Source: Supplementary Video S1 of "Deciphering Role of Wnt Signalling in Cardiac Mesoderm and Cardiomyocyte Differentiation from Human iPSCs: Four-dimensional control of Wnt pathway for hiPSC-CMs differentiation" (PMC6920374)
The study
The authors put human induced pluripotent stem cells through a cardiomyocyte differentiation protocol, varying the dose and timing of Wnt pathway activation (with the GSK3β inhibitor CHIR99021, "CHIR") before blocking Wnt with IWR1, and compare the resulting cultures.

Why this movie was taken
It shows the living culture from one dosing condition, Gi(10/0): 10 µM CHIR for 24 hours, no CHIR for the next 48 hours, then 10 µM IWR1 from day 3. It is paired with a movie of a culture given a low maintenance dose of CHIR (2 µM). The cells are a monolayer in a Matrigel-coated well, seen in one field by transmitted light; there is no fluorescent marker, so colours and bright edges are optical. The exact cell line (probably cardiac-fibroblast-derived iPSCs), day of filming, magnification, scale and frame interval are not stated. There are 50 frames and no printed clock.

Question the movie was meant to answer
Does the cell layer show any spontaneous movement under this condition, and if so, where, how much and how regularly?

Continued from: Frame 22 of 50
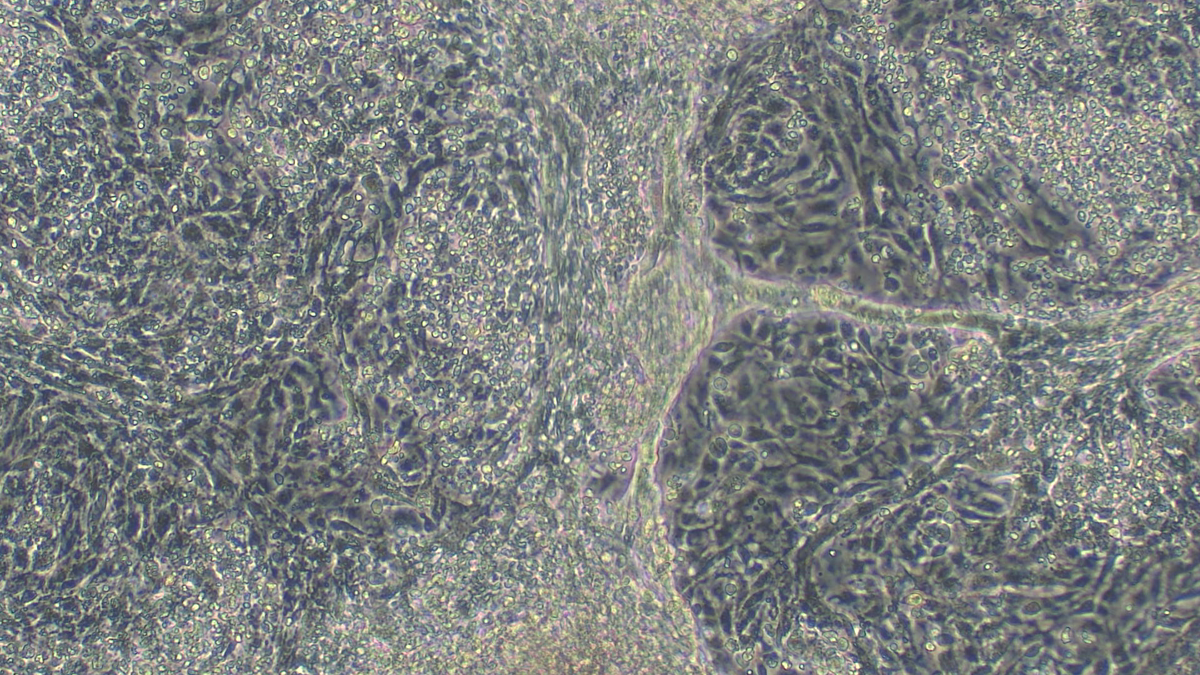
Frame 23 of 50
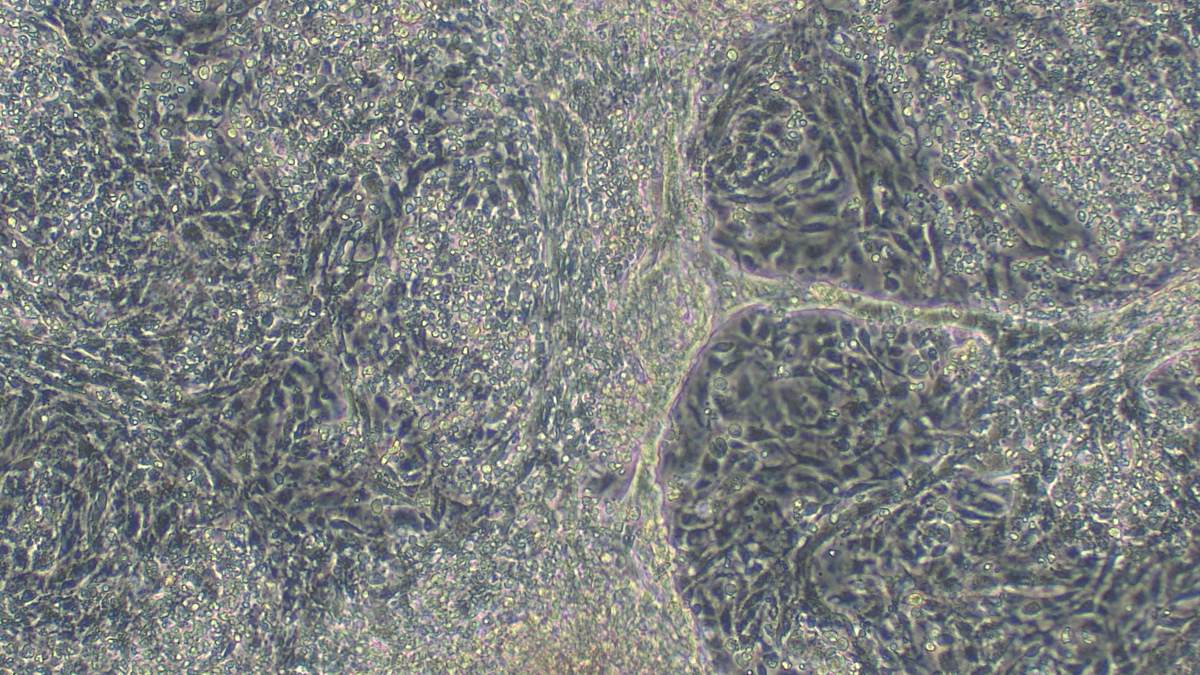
The ridge again swings past its resting place, repeating the overshoot of the first beat. In this single frame step the junction and the cord with its clump move well beyond rest toward the upper island, the junction by about a quarter of a rounded cell's diameter, while flattened cells in both islands keep their places. The junction regains granular texture, so its fast movement is subsiding at the far end of this swing. The step is larger than its neighbours, so a frame may have been skipped here.

An overshoot that recurs at the same stage is part of the beat, not a chance twist of the tissue. Passive recoil alone should not carry a heavily damped sheet past rest. Muscle nearer the upper island is therefore probably pulling last or relaxing last, so the ridge behaves as two muscles in series, each stretching the other. The lower ridge is by now on its way back. Cytosolic calcium would be falling throughout, though nothing here reports it. A slow settling should follow, as after frame 8.

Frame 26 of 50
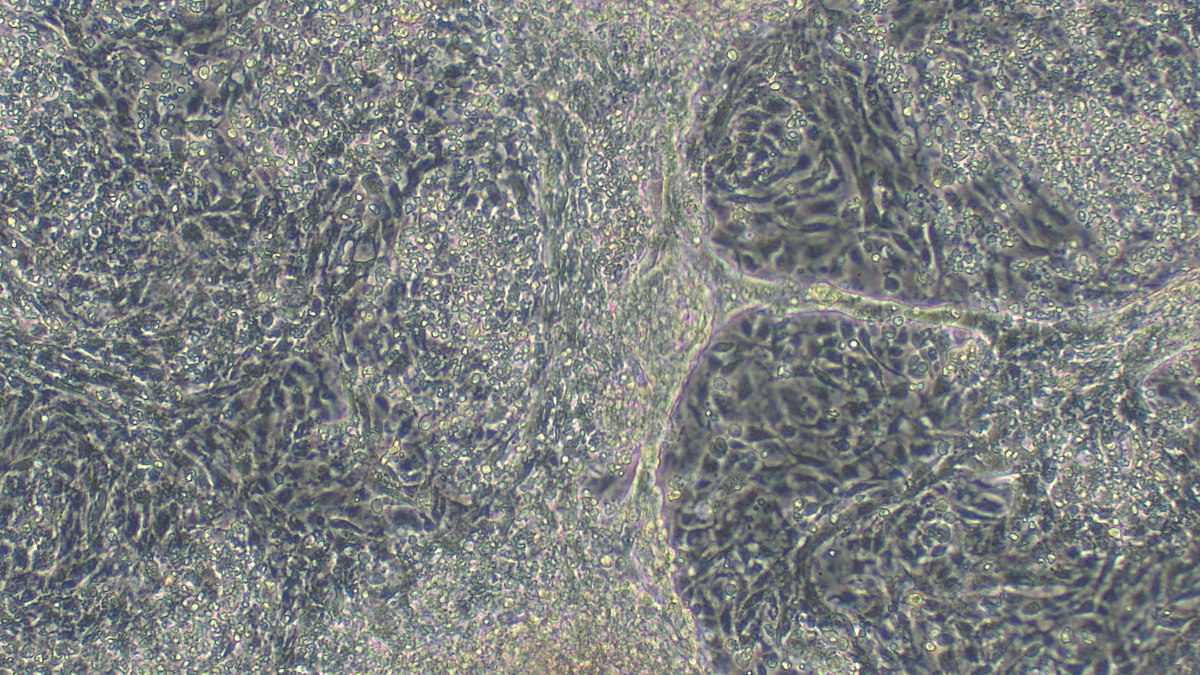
The dense tissue is relaxing slowly from the far end of its swing and has not quite come to rest. The cord and junction hold near that extreme at frame 24, then creep back toward the lower island, recovering about half of the overshoot or slightly more by frame 26. The packed ridge keeps its granular texture throughout, since this movement is slow, and the flattened cells of both islands stay in place.

The fast strokes are over and only a decaying return remains, as after the first beat. That shape suggests the last active region letting go while strained matrix and neighbouring cells even out their lengths, rather than lasting rearrangement of cells. In cardiomyocytes, late relaxation is governed by residual calcium and cross-bridge detachment, and this tail may reflect that or simply viscous tissue.

The second event is about eight frames past onset, at the same stage as the first was near frame 10. Regularity remains untested until an onset near frame 33.

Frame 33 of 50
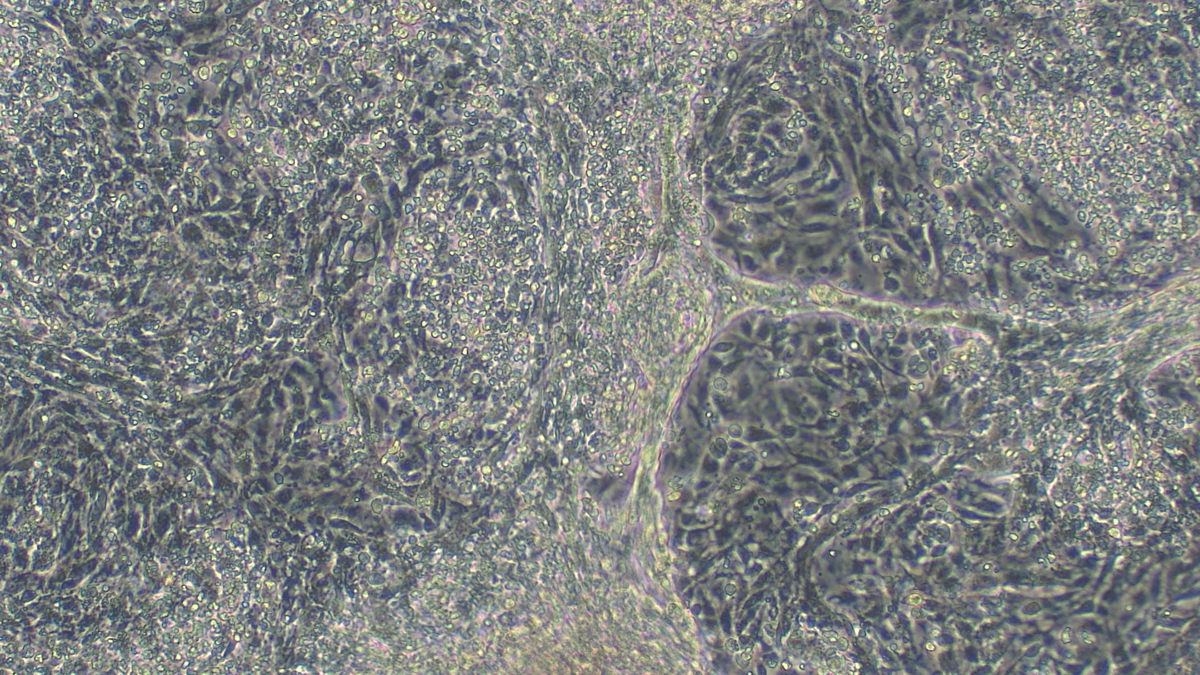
The dense tissue has begun a third contraction, at the time a regular beat predicted. The slow return ends near frame 28, and the ridge and cord then rest in place through frame 32. Within the last frame step, packed cells along the lower island and below blur into streaks, and the beaded margin there smears smooth. Flattened cells inside the island do not move. This frame resembles frame 2 more than frame 18, which caught its stroke further along. Allowing for that, the three onsets are about 15 to 16 frames apart, so the rhythm looks regular to within a frame or two, as expected if pacemaker-like cells depolarise to threshold at a steady rate.

The junction is still mostly granular and the cord's clump has shifted little, while the lower ridge and the cord's far end are already streaked, as at frame 2. Activation or pull may therefore reach the junction later, but the junction could simply move less at first. Both streaked regions appear within one frame step, too fast to show where the beat starts.

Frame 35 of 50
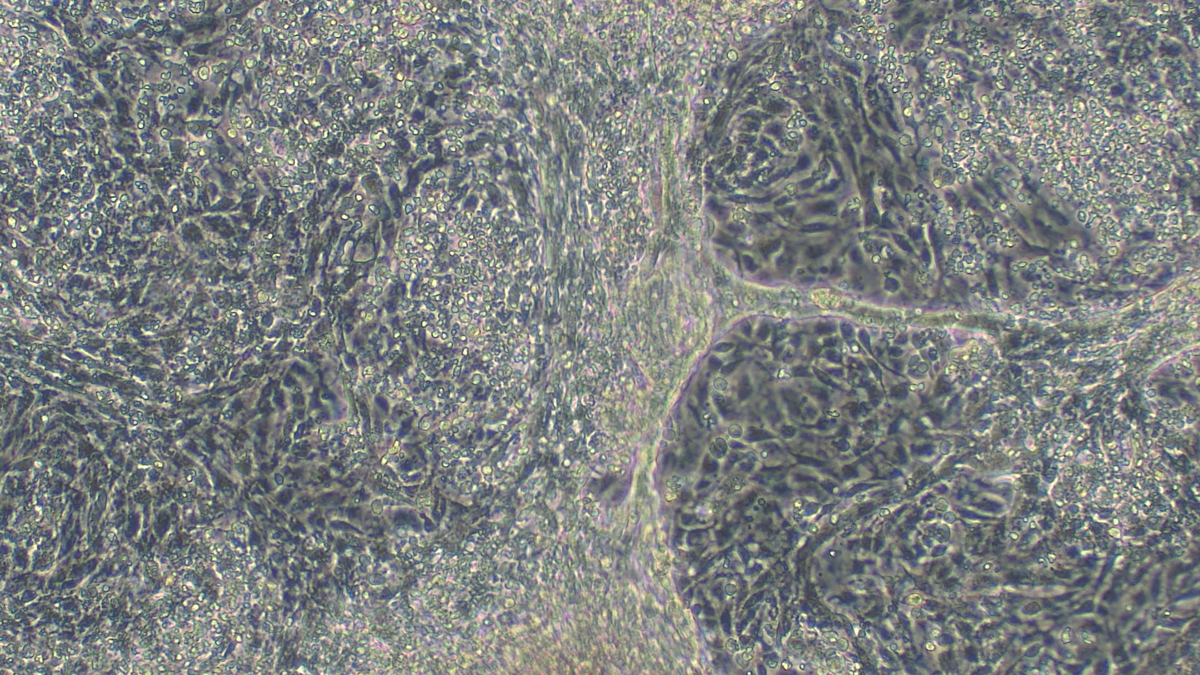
The third contraction is running through the same shortening stroke as the first two and is close to its peak. The cord and its clump move toward the lower island in nearly equal steps at frames 34 and 35. The lower ridge, which moved first, has already turned and heads back toward the junction, so the tissue between them is shortening. The rounded border cell is exposed again, and the flattened cells hold their places. Three matching strokes mean the same tissue is recruited each time, as expected of an electrically coupled cardiomyocyte sheet.

The junction streaks strongly at frames 34 and 35, at least a frame after the lower ridge. The same order was visible at frames 2 and 3. That could reflect an action potential arriving through gap junctions, but conduction in control iPSC-cardiomyocyte monolayers is about 10 cm/s (PMC7844414), probably fast for so short a distance. A mechanical lag, with the ridge tugging the junction along, is at least as likely. Calcium release is probably ending as force levels off; the junction should reverse within a frame or two.

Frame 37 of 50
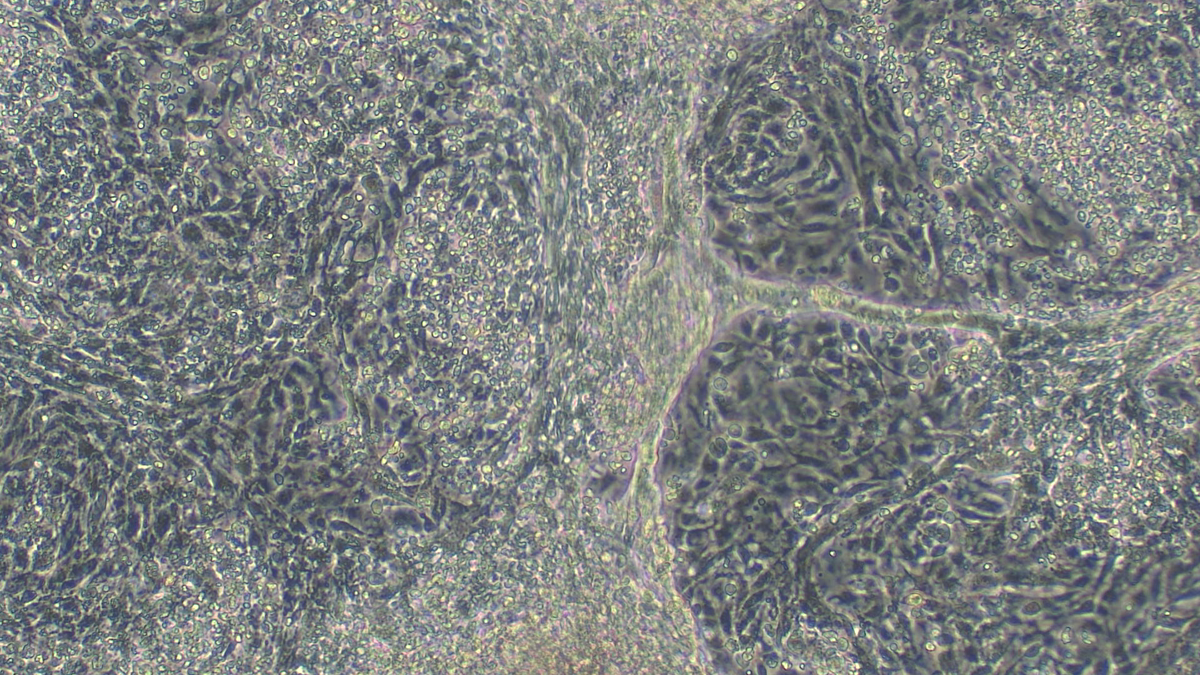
The tissue has passed peak shortening and is well into its third return, on the schedule of the first two beats. At frame 36 the cord is at its farthest toward the lower island and the junction is partly granular, a brief hold. By frame 37 the junction and the cord's base streak and have gone back almost to their resting places, while flattened cells in the islands hold still. Reversal comes about four frames after onset, against roughly three before, so the shortening phase as well as the rhythm repeats. That favours a stereotyped action potential and calcium transient, with calcium now probably being cleared.

The ridge along the lower island is sharper at frame 37, but it is not still at rest: it has been moving toward the junction since frame 35 and is now displaced that way. The lower ridge thus leads the reversal as it led the contraction. An earlier relaxation there, or a later pull from above the junction, could explain the order; motion alone cannot separate them.

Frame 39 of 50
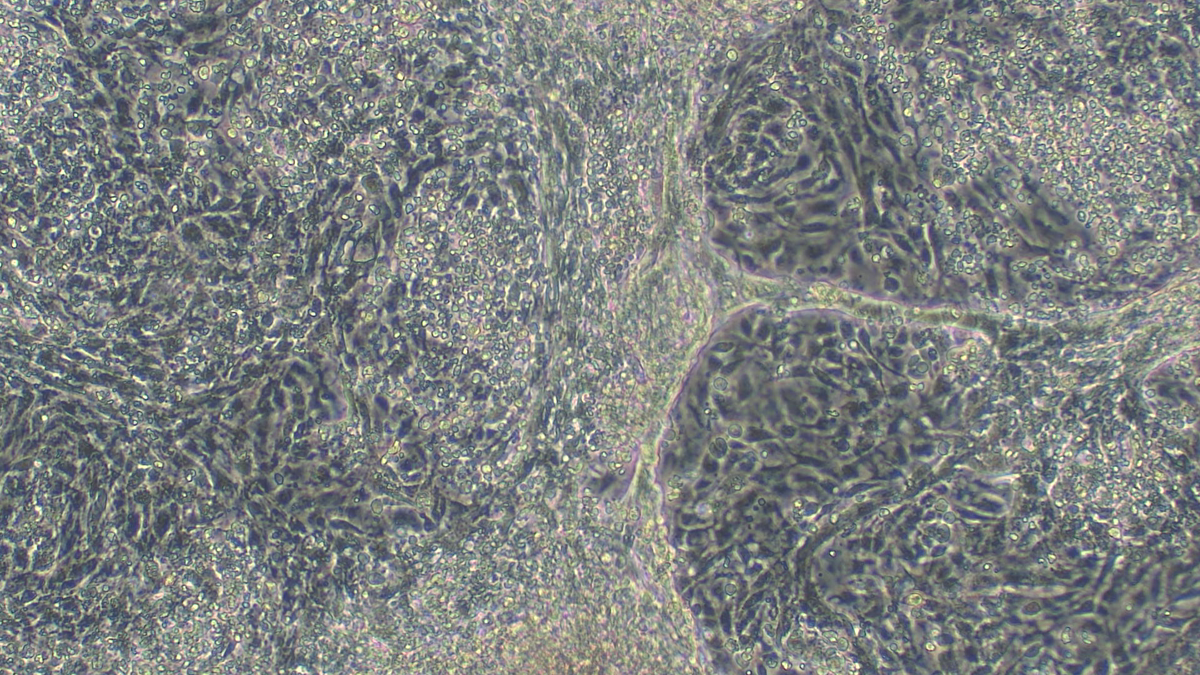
The dense tissue swings past rest for the third time, completing the second half of its beat. The cord's clump moves steadily toward the upper island through frames 38 and 39 and ends beyond its resting place. The junction goes farther, about a quarter of a rounded cell's diameter, losing most of its streaks as it slows. The lower ridge is already on its way back, while the flattened cells in both islands stay put.

Three overshoots of similar size show that each beat has two phases: the lower ridge shortens and draws the junction down to it, then the junction is carried the other way. Tissue nearer the upper island is probably shortening or holding tension as the lower ridge relaxes. In other iPSC-cardiomyocyte layers on rigid surfaces, regions that differ in strength or adhesion alternately shorten and stretch in this way (PMC9299844).

The tissue is six frames past onset and still displaced, so the beat has not ended. Slow settling should follow, and the next onset should come near frame 48 or 49.

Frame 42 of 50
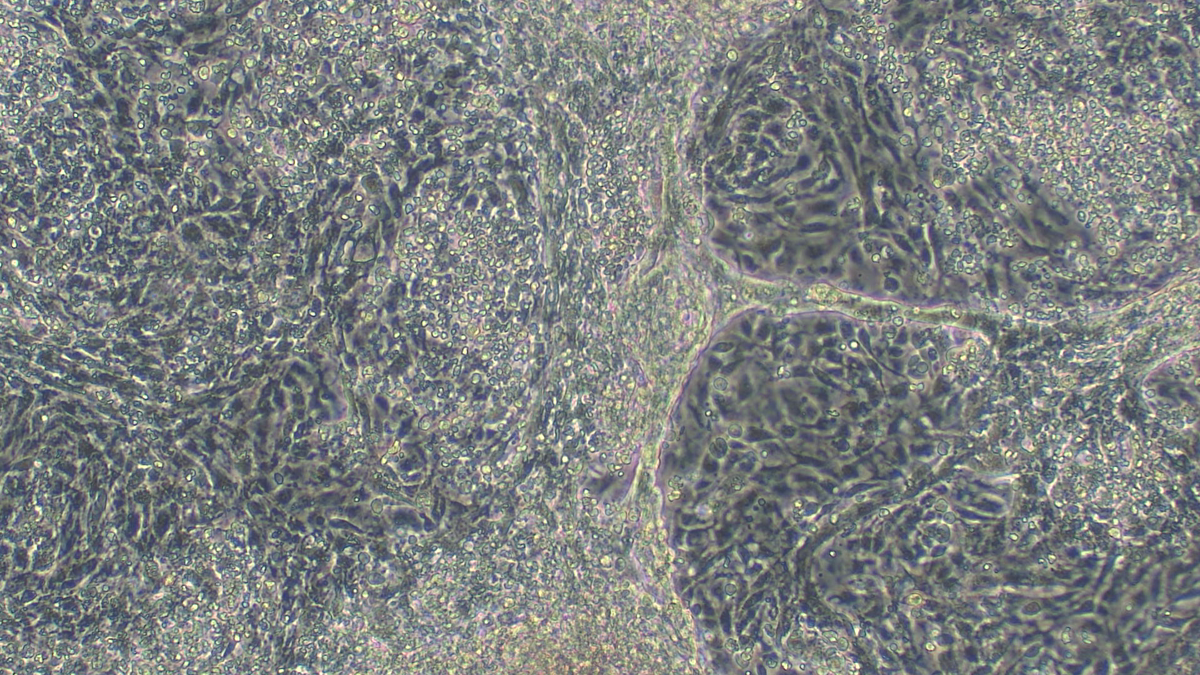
The dense tissue is settling back to rest after its third beat, and by frame 42 is nearly there. The cord and junction hold at the far end of their swing at frame 40, then return toward the lower island, recovering roughly four fifths of the overshoot. The junction sharpens and regains its granular texture over the same frames, and the flattened cells of both islands keep their places. Much of the return falls between frames 41 and 42, so a frame may have been skipped there.

Shortening, reversal past rest and slow return have now each occurred three times in the same tissue, which fits paced cardiomyocytes better than irregular twitching. As diastole is reached, calcium is probably low in the cytosol and the internal stores reloaded, while pacemaker-like cells drift toward threshold; none of that is visible without a reporter. The tissue is about nine frames past onset, so movement fills well over half of each cycle. The onset predicted near frame 48 or 49 remains the next test of the rhythm.

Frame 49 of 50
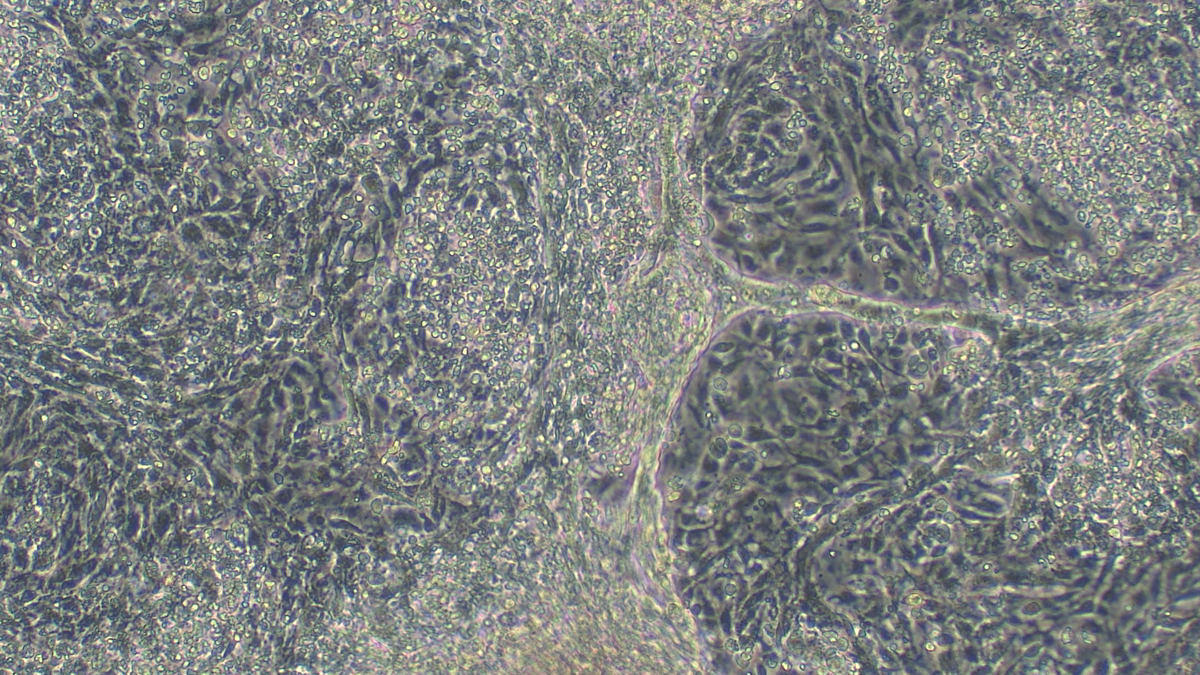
The dense tissue has begun a fourth contraction after another rest, so this culture beats spontaneously and nearly regularly. The ridge and cord finish settling by about frame 44 and keep their places until frame 48, when the lower ridge stirs slightly. One frame later its cells along the lower island and below smear into streaks, as does the cord's far end, while flattened cells inside the islands hold still. Frame 49 resembles frames 2 and 33, so a cycle of roughly 15 to 16 frames fits all four beats. A few skipped frames would blur this by a frame or two, and the rate in beats per minute cannot be given.

The junction is still mostly granular while the lower ridge streaks, so the lower ridge moving first is repeatable. That could reflect a pacemaker site closer to it, or simply stronger muscle there tugging on the junction. In other iPSC-cardiomyocyte sheets contraction can start at several sites although excitation spreads from one (PMC7511828), so first movement need not mark the pacemaker. Stereotyped strokes strongly suggest functional cardiomyocytes in the dense tissue; the thin islands show no clear contraction of their own.

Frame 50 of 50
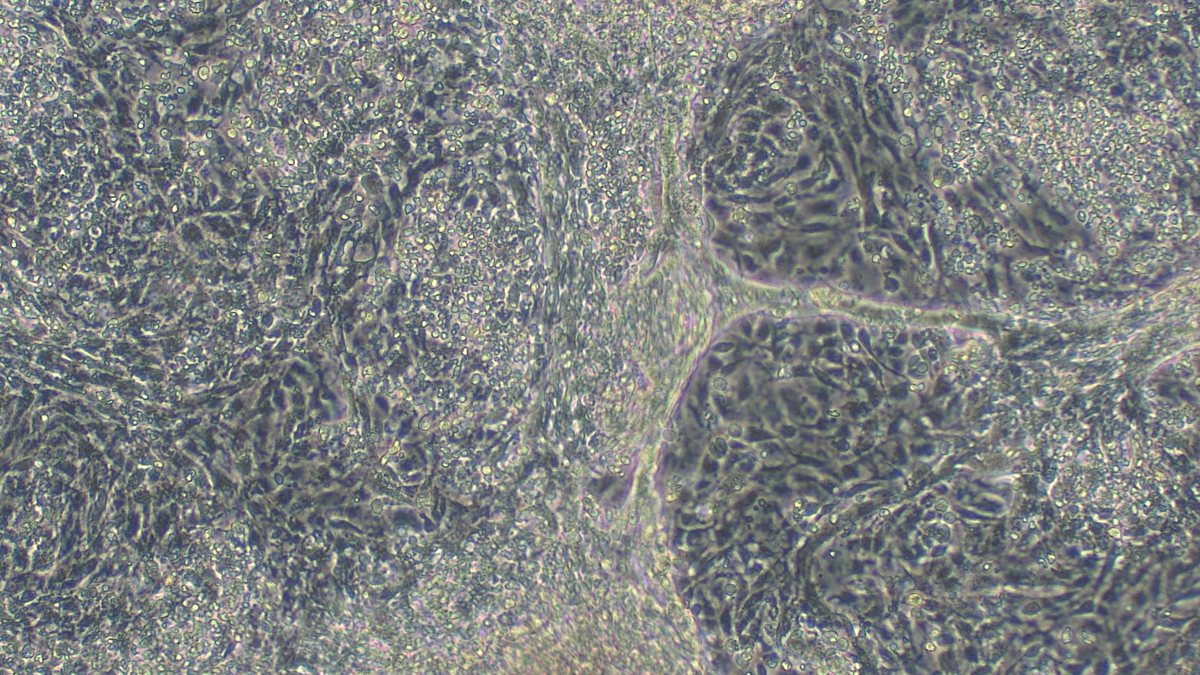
The fourth contraction is now in full stroke, following the same path as the earlier beats. The cord and its clump move toward the lower island, the junction's packed cells streak along the ridge, and the ridge draws back to expose the same rounded border cell, while the island's flattened cells hold still. The junction again streaks strongly one frame after the lower ridge, as in the first and third beats. That repeats the lag but cannot separate electrical spread from mechanical tugging.

The movie ends before this beat's peak and reversal. Even so, three full cycles and a fourth onset show spontaneous, nearly regular beating in the dense ridge, the cord and some neighbouring dense patches. Probably, then, a single CHIR pulse followed by IWR1 yielded electrically coupled, working cardiomyocytes here, with recurrent calcium release driving each shortening. One unlabelled field cannot give the fraction of cardiomyocytes. Some dense tissue may be pulled passively, and a refractile dense patch beyond the upper island barely moves at all, so thick tissue is not always beating tissue.

